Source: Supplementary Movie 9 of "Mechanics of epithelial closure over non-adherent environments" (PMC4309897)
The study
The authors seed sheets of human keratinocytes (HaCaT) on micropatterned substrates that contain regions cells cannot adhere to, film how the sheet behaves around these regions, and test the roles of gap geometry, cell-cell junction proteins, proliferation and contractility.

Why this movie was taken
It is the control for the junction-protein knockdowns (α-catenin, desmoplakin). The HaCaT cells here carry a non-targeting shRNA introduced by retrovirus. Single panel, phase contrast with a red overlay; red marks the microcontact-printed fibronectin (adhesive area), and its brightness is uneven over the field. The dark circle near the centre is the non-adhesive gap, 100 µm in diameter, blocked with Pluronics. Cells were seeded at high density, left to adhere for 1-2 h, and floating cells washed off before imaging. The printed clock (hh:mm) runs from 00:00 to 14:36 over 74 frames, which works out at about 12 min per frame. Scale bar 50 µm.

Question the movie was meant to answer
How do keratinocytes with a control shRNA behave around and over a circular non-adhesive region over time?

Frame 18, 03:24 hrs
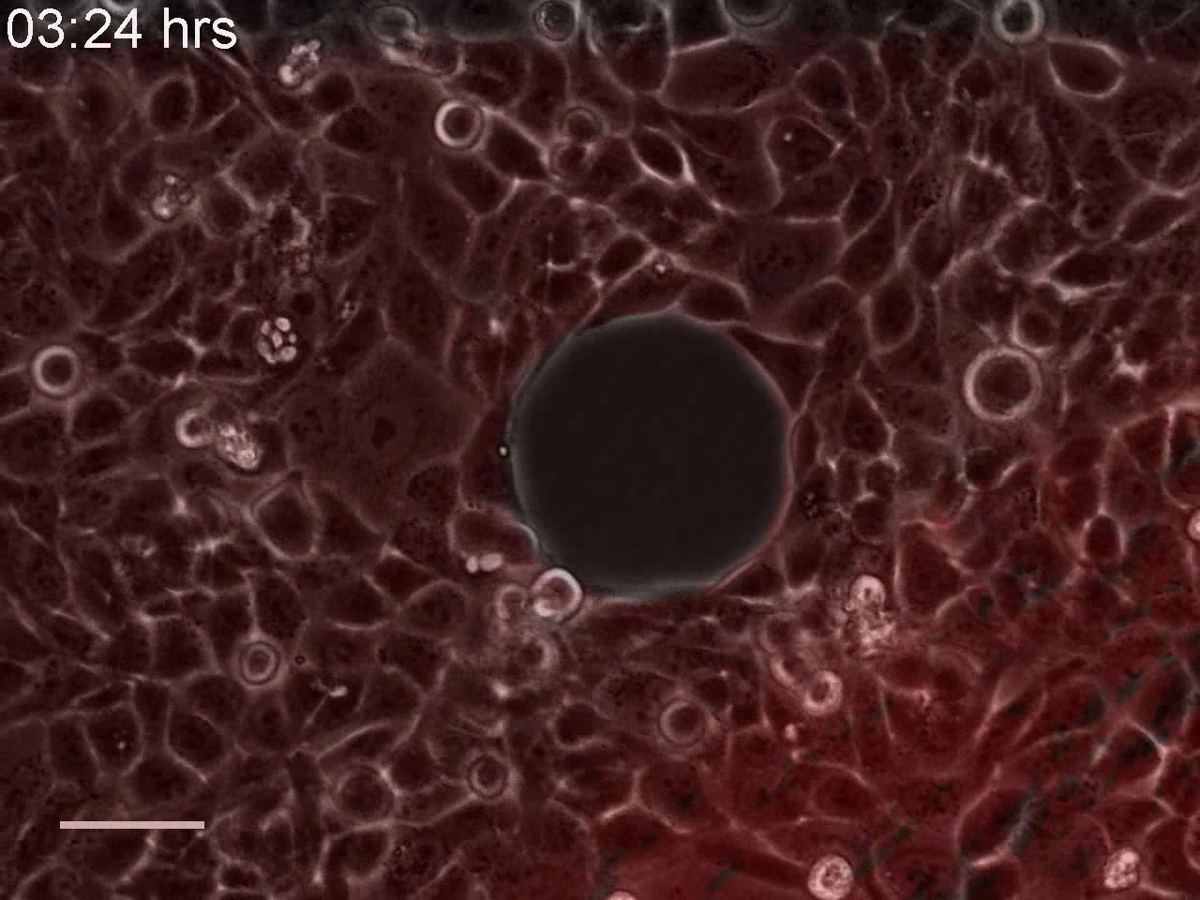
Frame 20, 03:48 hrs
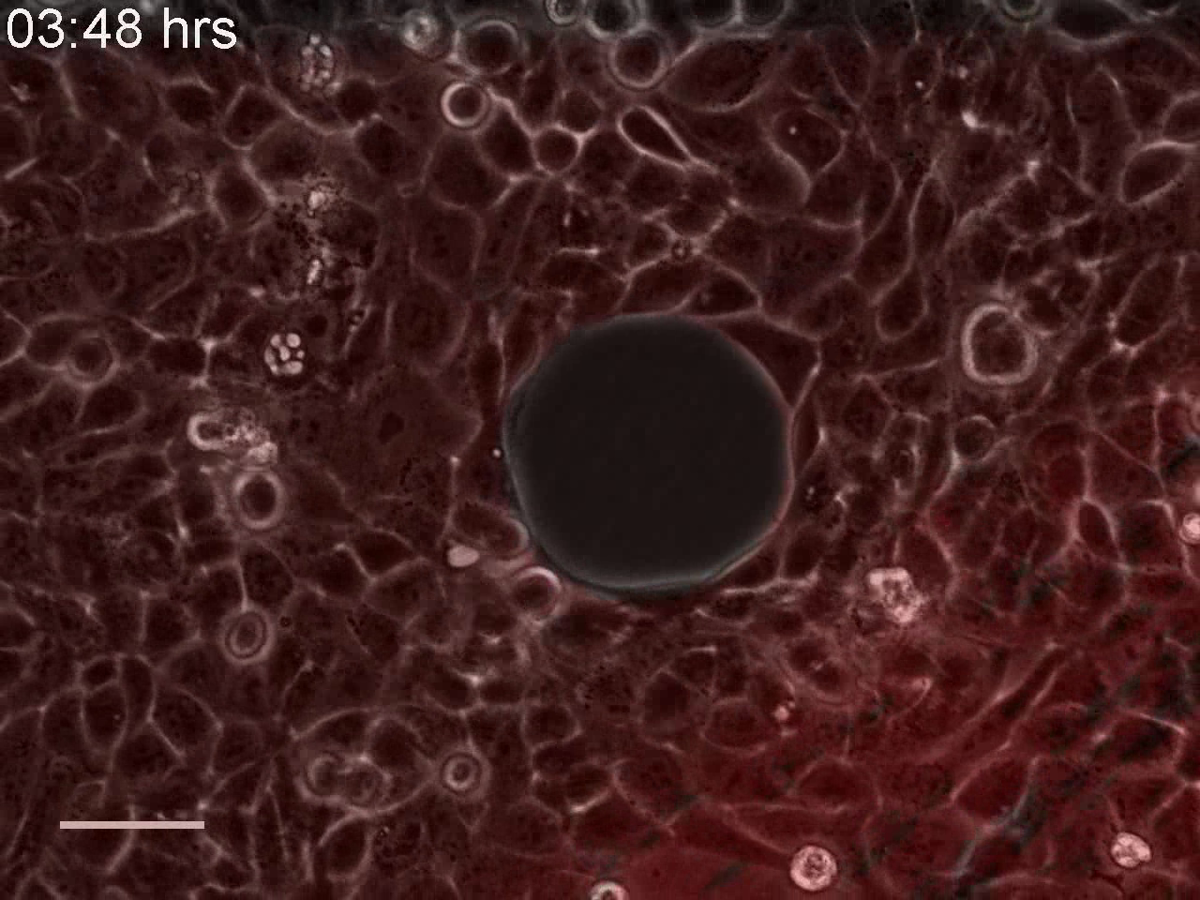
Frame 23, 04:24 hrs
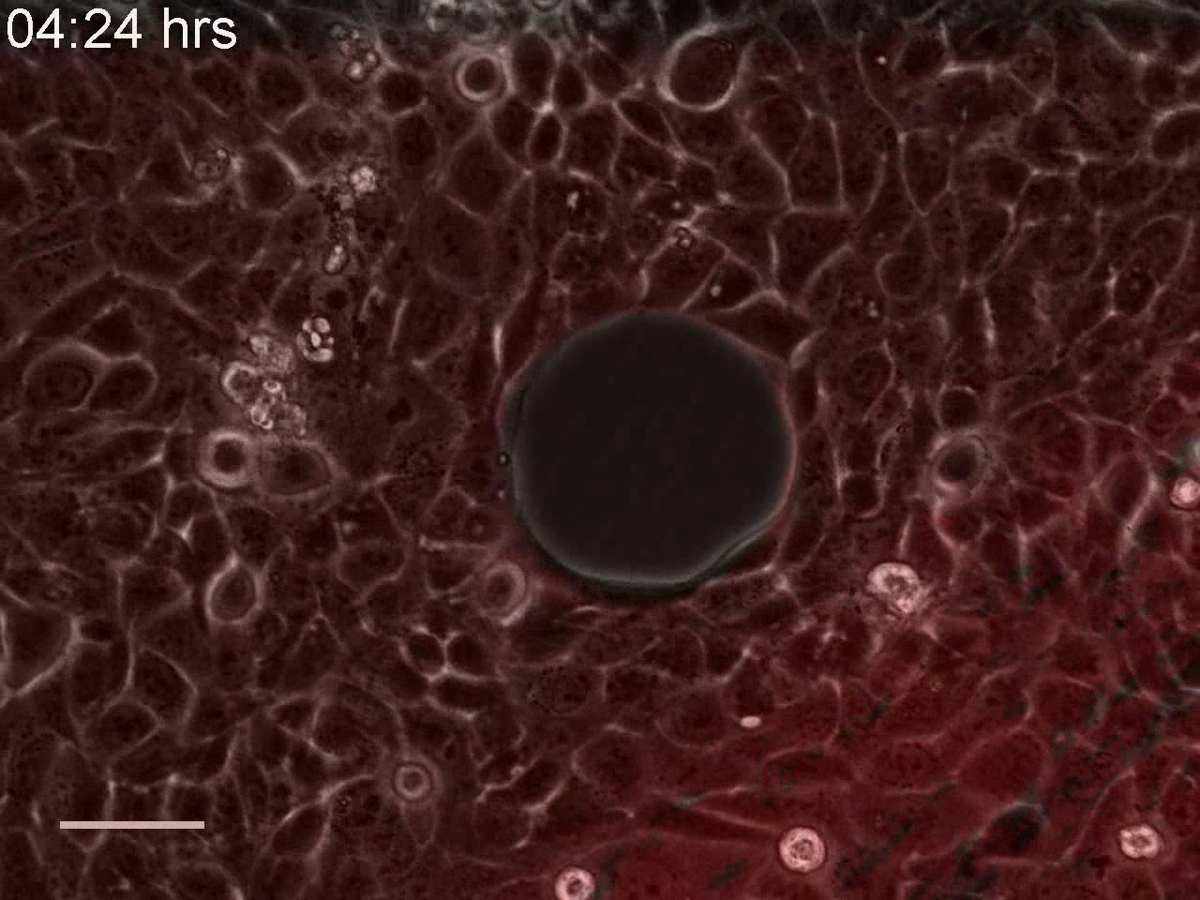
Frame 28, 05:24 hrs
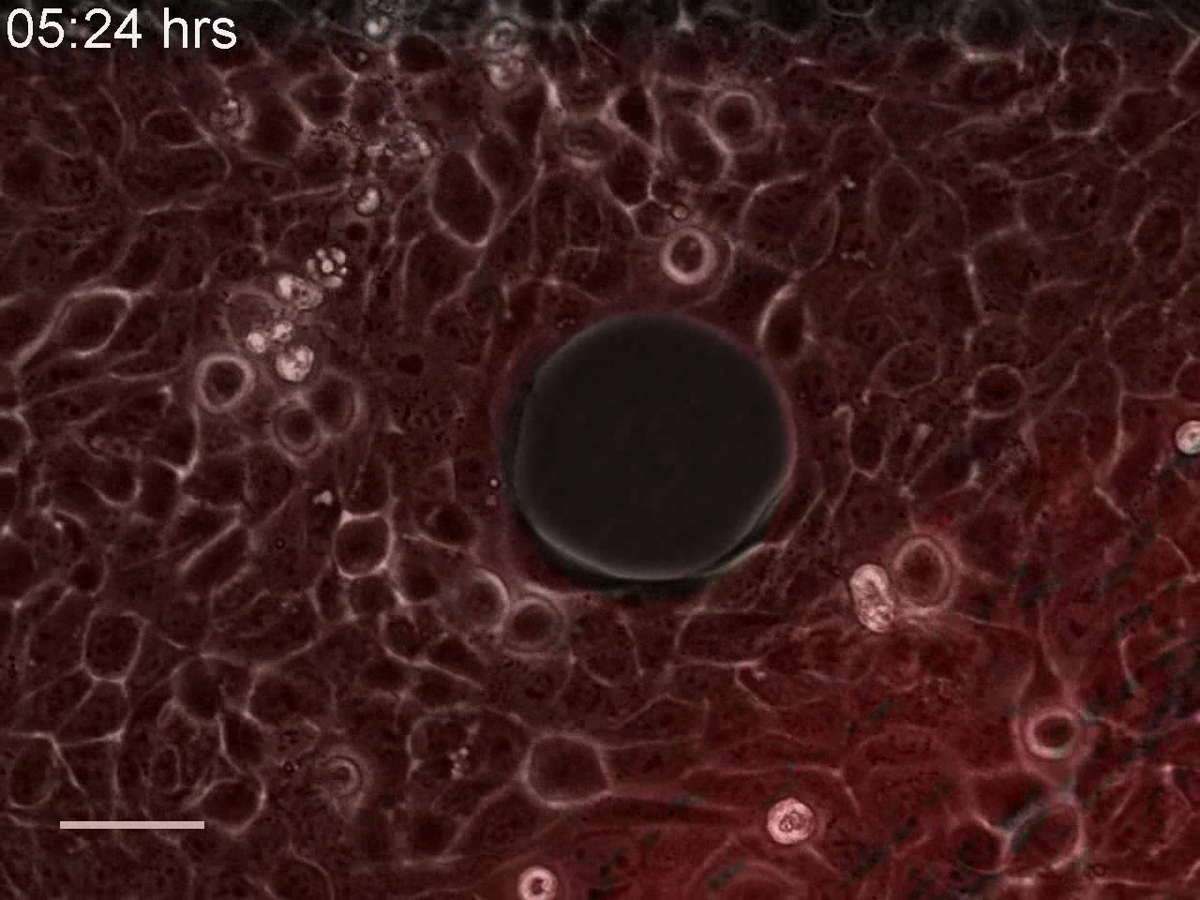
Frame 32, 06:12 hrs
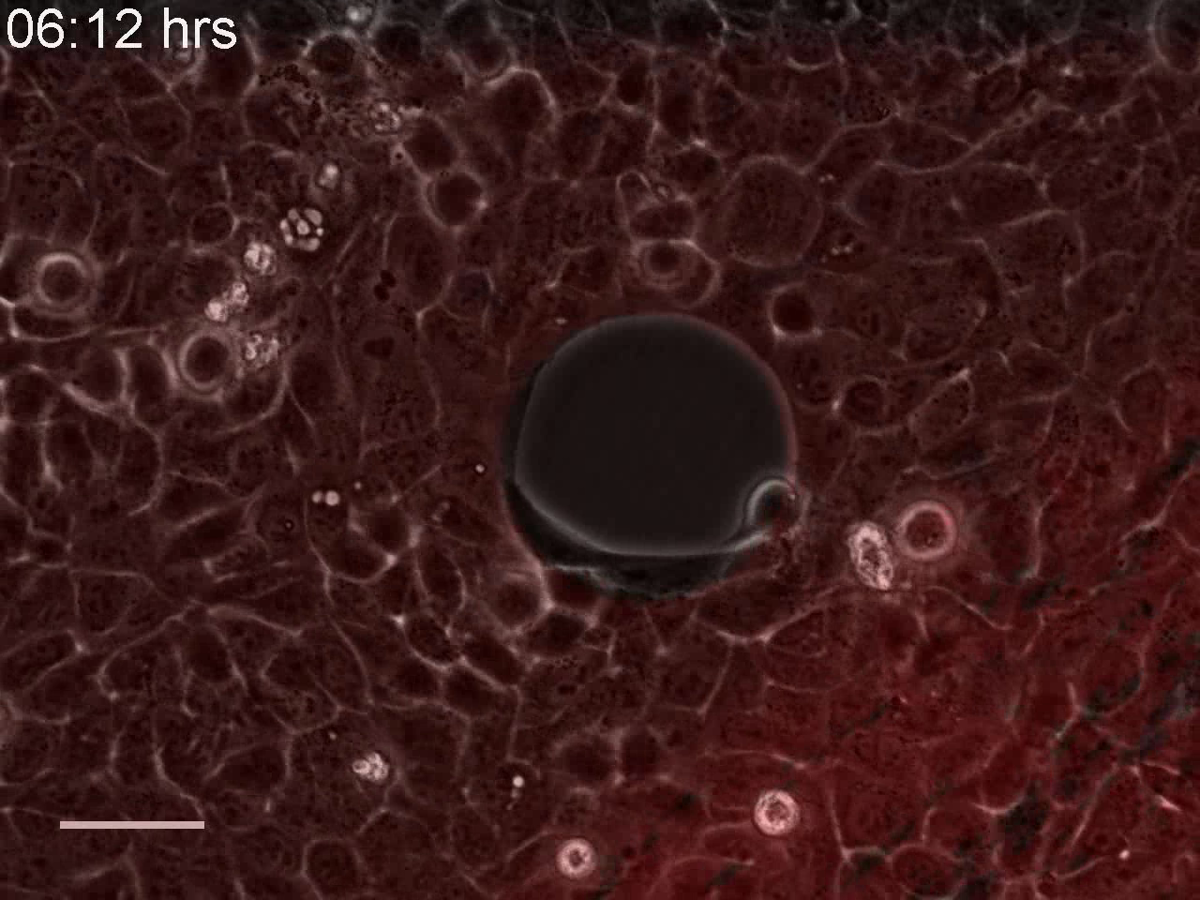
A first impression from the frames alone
Bridge growth seems to follow stop-start pulses of sheet motion from the lower right. The notes report an overhang that starts, stalls, advances, slows and surges, but do not link these steps to sheet flow. Bodies riding the layer right of the gap appear to keep the same timetable while the gap stays fixed. By eye, the cluster moves upward about 10 µm from 03:12 to 04:00, when the shelf first appears. It holds or slips back slightly until 05:24, during the stall, then moves up about 20 µm by 07:00, during the first steady advance. The round cell beside it backs off a few µm until 08:12, when lower-edge gain is small, and moves up nearly 20 µm by 10:00, during the surge. It then retreats by more than 20 µm until about 12:00, and closure finishes after it turns upward again. Epithelial sheets, including keratinocytes, can oscillate collectively in other settings. My inference is that each pulse may push cells over the Pluronics, while junctions or edge tension keep much of the gain, as a ratchet would. One exception is that the hole still shrinks during part of the 10:00-11:48 retreat.

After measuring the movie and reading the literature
Gap closure partly tracks inflow of nearby sheet
In this one filmed gap, and in two of four other scored gaps, the open hole shrank faster when the skin-cell sheet around it moved inward, but the movies cannot tell whether the sheet pushes the edge or the contracting edge pulls the sheet.

The test that would settle the ratchet, separating push from pull, cannot be run on these movies. Several tests that could be run went against it.

The timetable itself is real in this one gap. The lower edge of the suspended bridge gains 5.5 um, stalls, gains 19 um, stalls, then surges. The loose cluster and round cell to the right rise, hold, rise, slip, rise and retreat about 25 um on the same schedule. Attached cells just outside the rim rise 4.6, 3.8, 13.6, 4.3 and 21.3 um, then fall 27 um while the edge still creeps forward. Substrate and rim do not drift.

'From the lower right' is not supported. Coupling fades over about 50-60 um below the rim and the far lower right does not rise in the first advance. In the surge all four sides converge. Regional averages show no relation.

The ratchet is only partly supported. In overhanging sectors the edge moves 10.7 um/h with the sheet entering, 5.8 with it still, 7.5 with slow retreat and 2.6 with fast retreat. It thus has drive without inflow; frames 29-38 lost 1305 um2 with almost no net inflow. The hole later enlarged and slid right before closing, which a strict ratchet forbids. Clear holding during retreat appears in none of four other movies; desmoplakin-knockdown edges go backward.

Whole-ring inflow tracks area loss here (0.89-0.91) and in 2 of 4 other scored movies, wild type and 150 um, but not with desmoplakin knockdown or thymidine. Overhanging-sector coupling is significant in 3 of 4 others but borderline here (p=0.058), and mismatched directions do as well or nearly as well in three movies. Only wild type passes every coupling test. alpha-catenin-knockdown cells form no sheet to score.

Cause is untested. A contracting edge would pull neighbours in and let them recoil. A closed ring should not by itself translate with the sheet, as the hole does in two of five movies, but here it does not. Lags differ in sign between movies. I favour an edge drive plus partial coupling to sheet fluctuations.

The source paper, the nearest I opened, reports fluctuating closure and ascribes it to intermittent purse-string relaxation (Fig. 2a). I found no sheet flow measured around the gap. Epithelial oscillation is known, and a recalled, unopened PNAS 2015 study may already combine purse-string and fluctuations. What is left is a modest, causally undirected correlation: a new case of a known kind.

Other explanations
1. Sheet pulses push and edge tension ratchets (first reader): about 0.15. FOR: sheet leads by 1-2 frames below the rim; here the gain survives a 27 um sheet retreat; hole centre follows near-ring translation in 2 of 5 movies (wild type x 0.63, y 0.33; desmoplakin x 0.49, y 0.64). AGAINST: no such translation link in the main movie (0.09, -0.27; far ring y -0.54), 150 um (-0.04, -0.21) or thymidine (n.s.); wild-type link is not significant at the far ring (p=0.12, 0.08). Edge speed when the sheet leaves is negative in desmoplakin (-1.4, -2.8), thymidine (-0.5, n=13) and most wild-type samples (-1.0, n=25; but 4.4, n=6); 150 um +1.8 (n=10). Hole reopens late here. No pulse from the far lower right in the first advance.
2. Contracting edge pulls the sheet, which then recoils; or intermittent purse-string relaxation (paper's reading): about 0.4, overlapping the best explanation. FOR: in the surge, fr43-48, all four sides converge (8.5, 11.6, 7.3, 6.8 um/h); decay with distance. AGAINST: sheet swings right of the gap at 50 um and more. Lags do not decide: overhang best lag is -1 frame (main), -2 (wild type, desmoplakin), 0 (150 um), +2 to +3 (thymidine).
3. Chance alignment of slow signals: about 0.2 for the three-pulse timetable.
4. Drift, overlay or tracking artefact: under 0.03.

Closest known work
Nearest opened: PMC4309897 (source). Same gaps and the same stop-start closure, attributed to purse-string relaxation. Left as new: a measured link between motion of the surrounding sheet and hole-area loss, in 3 of 5 movies, with no causal direction.
PMC6235569 (opened, passages; MDCK): epithelia oscillate in and out over tens of hours, needing actomyosin and E-cadherin. Same: sheet-scale to-and-fro. Differs: no non-adhesive gap, no link to closure.
PMC13016479 (opened, passages; review): purse-string is the primary mechanism on non-adherent substrates; mentions a model with biphasic contraction and transient opening. No sheet pulses gating closure in the passages seen.
PMC4510701 (abstract only): crawling plus cable, gap geometry.
Lead from memory, not found by search, not opened: Nier and colleagues, PNAS 2015, which I recall as purse-string plus epithelial fluctuations plus friction. If right, it largely anticipates the general idea.

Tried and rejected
Broad regional vertical motion against edge speed: no significant relation (lower right r=0.22, p=0.31; right 0.10; whole field -0.62), so coupling is not field-wide. Lower sector over fr17-58 not significant. Translation test negative in the main movie. Mismatched-direction control weakens sector claims in three movies. The lower-ring test in a check gave NaN and was redone in a check. Far-ring coupling drops: wild type 0.38, p=0.12; 150 um 0.30, p=0.075; desmoplakin -0.02; thymidine 0.47, p=0.07 (main 0.81). Area after frame 59, and parts of the thymidine and desmoplakin outlines, follow cells or debris. Many correlations were run without multiple-test correction. 200 um, MDCK and blebbistatin movies not opened (limit of five).

